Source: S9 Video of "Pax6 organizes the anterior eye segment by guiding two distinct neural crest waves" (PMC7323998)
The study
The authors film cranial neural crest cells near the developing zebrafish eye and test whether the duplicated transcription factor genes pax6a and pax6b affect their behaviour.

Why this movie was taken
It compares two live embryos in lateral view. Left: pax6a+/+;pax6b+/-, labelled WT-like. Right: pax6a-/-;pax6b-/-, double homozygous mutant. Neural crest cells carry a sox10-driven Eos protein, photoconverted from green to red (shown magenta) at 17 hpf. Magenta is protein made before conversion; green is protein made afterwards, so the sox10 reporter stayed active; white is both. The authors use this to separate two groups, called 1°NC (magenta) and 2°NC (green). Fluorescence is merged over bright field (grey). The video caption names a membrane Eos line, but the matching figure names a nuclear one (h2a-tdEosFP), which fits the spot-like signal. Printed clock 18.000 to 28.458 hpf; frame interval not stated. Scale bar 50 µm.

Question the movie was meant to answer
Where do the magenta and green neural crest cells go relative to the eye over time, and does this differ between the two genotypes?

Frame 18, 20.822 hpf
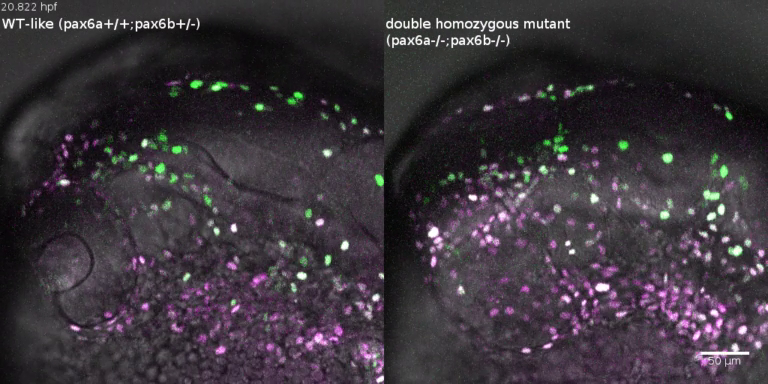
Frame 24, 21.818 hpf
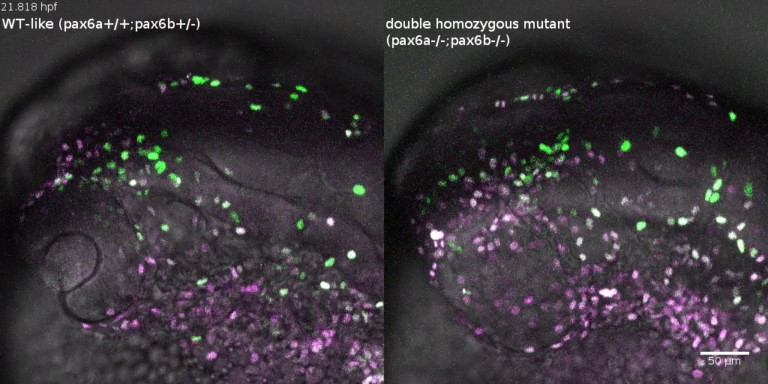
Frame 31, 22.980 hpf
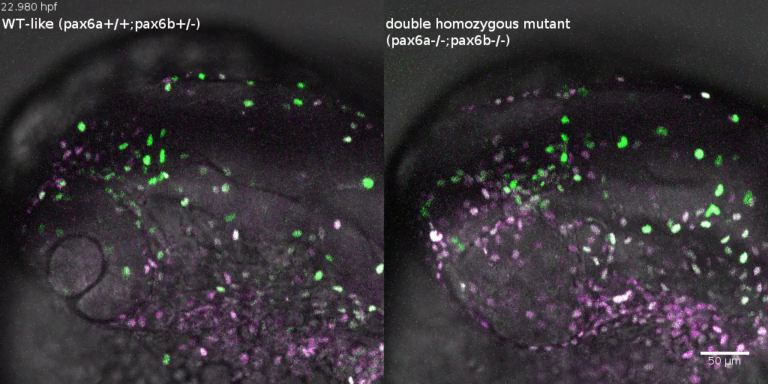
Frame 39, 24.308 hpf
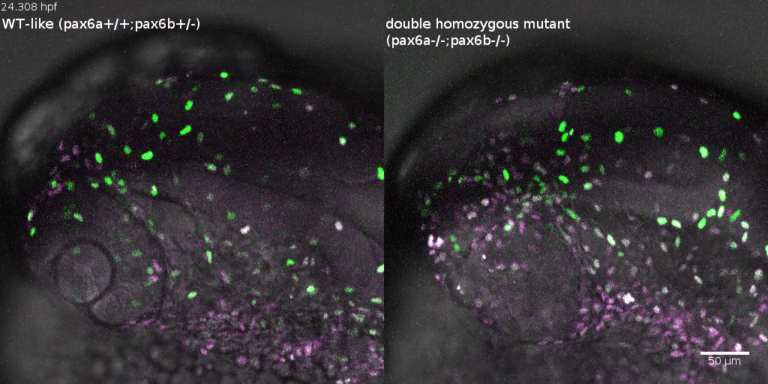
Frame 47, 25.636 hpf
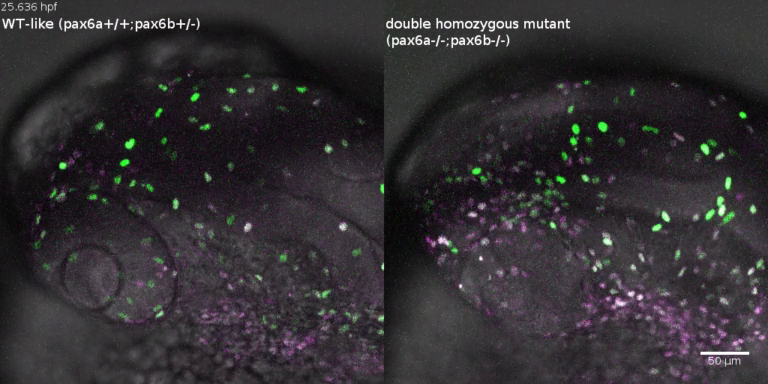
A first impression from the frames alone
A standing column above the mutant 2°NC cluster could keep refilling it. Seen: from about 20.7 hpf to the end, bright green nuclei form a short dorsoventral column at nearly the same head level above the mutant cluster, and at least one bright cell from behind travels forward to join it. The WT-like counterpart loosens into a diagonal string by about 24.3 hpf. Inference: a stable cluster count does not prove that cells fail to leave. Continued supply down the column could balance exit, so the phenotype may be prolonged input, a blocked release, or both. The notes treat persistence mainly as failed dispersal, entry or guidance.

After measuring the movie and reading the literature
No visible refilling by the standing cell column
In one zebrafish embryo lacking both pax6 genes a file of bright neural crest cells stands above the eye for about six hours, but after about 23 hours of development none of the few cells that could be followed from it was seen to join the stuck cluster below, so refilling is not shown, although hidden refilling is not excluded.

The decisive tests, 3D tracking or photoconverting only the cluster, cannot be done on this projected movie. My tracker is also insensitive: it recovers only 1 of 9-11 early and 0 of 10 later upper cells reaching the eye rim in the WT-like embryo, where entry is known. What follows is therefore 'not seen', not 'does not happen', in one embryo per genotype.

In the double mutant, neural crest cells that should enter the front of the eye stay heaped at its upper rim. The first reader saw a file of bright nuclei above this heap and asked whether it refills it. The file is real. Up to about frame 26 it is the dense upper rear end of the heap; it opens into a file at 22.3-22.6 hpf and lasts to the end of live imaging at frame 64. A bright cell does come forward from behind, but it joins at the top and ends 32 px more dorsal.

Six bright cells chosen by eye stay, rise, sink part-way or pass over the heap; none is in it at 28.5 hpf. Because that set was hand-picked, I then listed every long track starting above the cluster. For starts at frames 30-64, 0 of 4, 0 of 2 and 0 of 6 entered, depending on settings. For starts at frames 20-29, 2 of 10, 2 of 10 and 2 of 11 entered, only 0 of 7, 1 of 8 and 0 of 6 from the column itself. A bright cell that sat beside the forming column dropped about 40 px to the top of the heap at frames 26-31 and then moved forward. Early input near 22 hpf therefore exists; prolonged input from the bright column is not seen.

Of long cluster tracks, 12 of 18, 10 of 14 and 22 of 28 are first detected inside, and 1-3 leave. This favours cells staying, but tracks break after a median 11-16.5 frames, so the original point stands: a persistent cluster does not by itself prove that the same cells stay. Spot counts and kymograph traces show some descent at frames 28-40 and go partly against a static picture.

The paper already reports the persistent cluster, 3 of 3 double mutants, and plots tangled 24-28 hpf tracks there; it cites a similar heap in Pax6-deficient rats. Neither the column nor turnover is described in what I read. No other movie shows this mutant. Why the cells stay is untested here. Interest is low.

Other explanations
(1) Bright column refills the cluster after about 23 hpf: about 8%. For: one column cell sinks 15-26 px (149->164, peak 175) but stops at the base. Against: 0 of 2-6 tracks enter. (2) Input around or before 22.7 hpf, during assembly: about 75% that some occurs. For: 2 of 10-11 tracks starting at frames 20-29 enter, mostly from the front part rather than the column (column 0/7, 1/8, 0/6); 6 of 14 short tracks in the column box sink more than 8 px at frames 14-31; one bright cell drops about 40 px at frames 26-31 and moves on. The paper checks hpf the cluster-forming phase. (3) Hidden turnover from dim or medial cells or division: about 20%, not excluded; some edge cells sink (178->199, 183->202, 183->197) and cluster spots rise 1->17 (frames 26-62), both confounded by reporter recovery, threshold and crowding. (4) Partial exit with retention of the rest: 1-3 cluster tracks leave; an elongated green cell lies at the rear rim at frames 38-40. (5) Column cells are pigment or glial precursors: possible, identity untested. (6) Bright-field seam: an edge near x 181 at frames 30-35 is present above and also, more weakly, at the bottom of the panel; a seam is not ruled out, but bright nuclei move across this level and the file shifts with them, so it would not create the cells.

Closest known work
Nearest opened: PMC7323998, the source; same cluster persistence and mutant tracks. Left over: only that this column is a standing file whose followed cells do not visibly join the cluster after about 23 hpf, in one embryo. Rat Pax6-/- crest aggregating at the dorsal eye edge is known to me only through the source's sentence (its reference 55 not opened). PMC7266958 (passages opened): normal colonisation by sox10 and other reporter cells; no refill result seen. PMC7785809 (passages opened): review, no turnover result seen. PMC8993216 (abstract only): retinoic acid inhibition prolongs crest production and emigration; other tissue and cause. Six searches returned no paper on refilling of a Pax6 mutant crest cluster.

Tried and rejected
Greedy tracker: merged neighbours after frame 41. Line-crossing counts: mutant down/up 0-3 / 0-1 per line, WT-like 0-1 down per line; failed the WT-like control, not used. Cluster-box spots 1->17 and green area 604->850->538, red area 931->405: confounded by recovery, fading and threshold, not read as gain or loss. Kymograph: near-horizontal bright column traces, but also descending traces at about frames 28-40 in both the column and cluster bands, which go against a fully static picture. My first draft's '0 of 6' was a hand-picked set and left out the bright descending cell of a check and the sinking track 173->190; replaced by the inventory of a check. My first draft also used WT-like descent as an argument (3 tracks); the control in a check is too weak for a comparison of rates, so this is withdrawn.

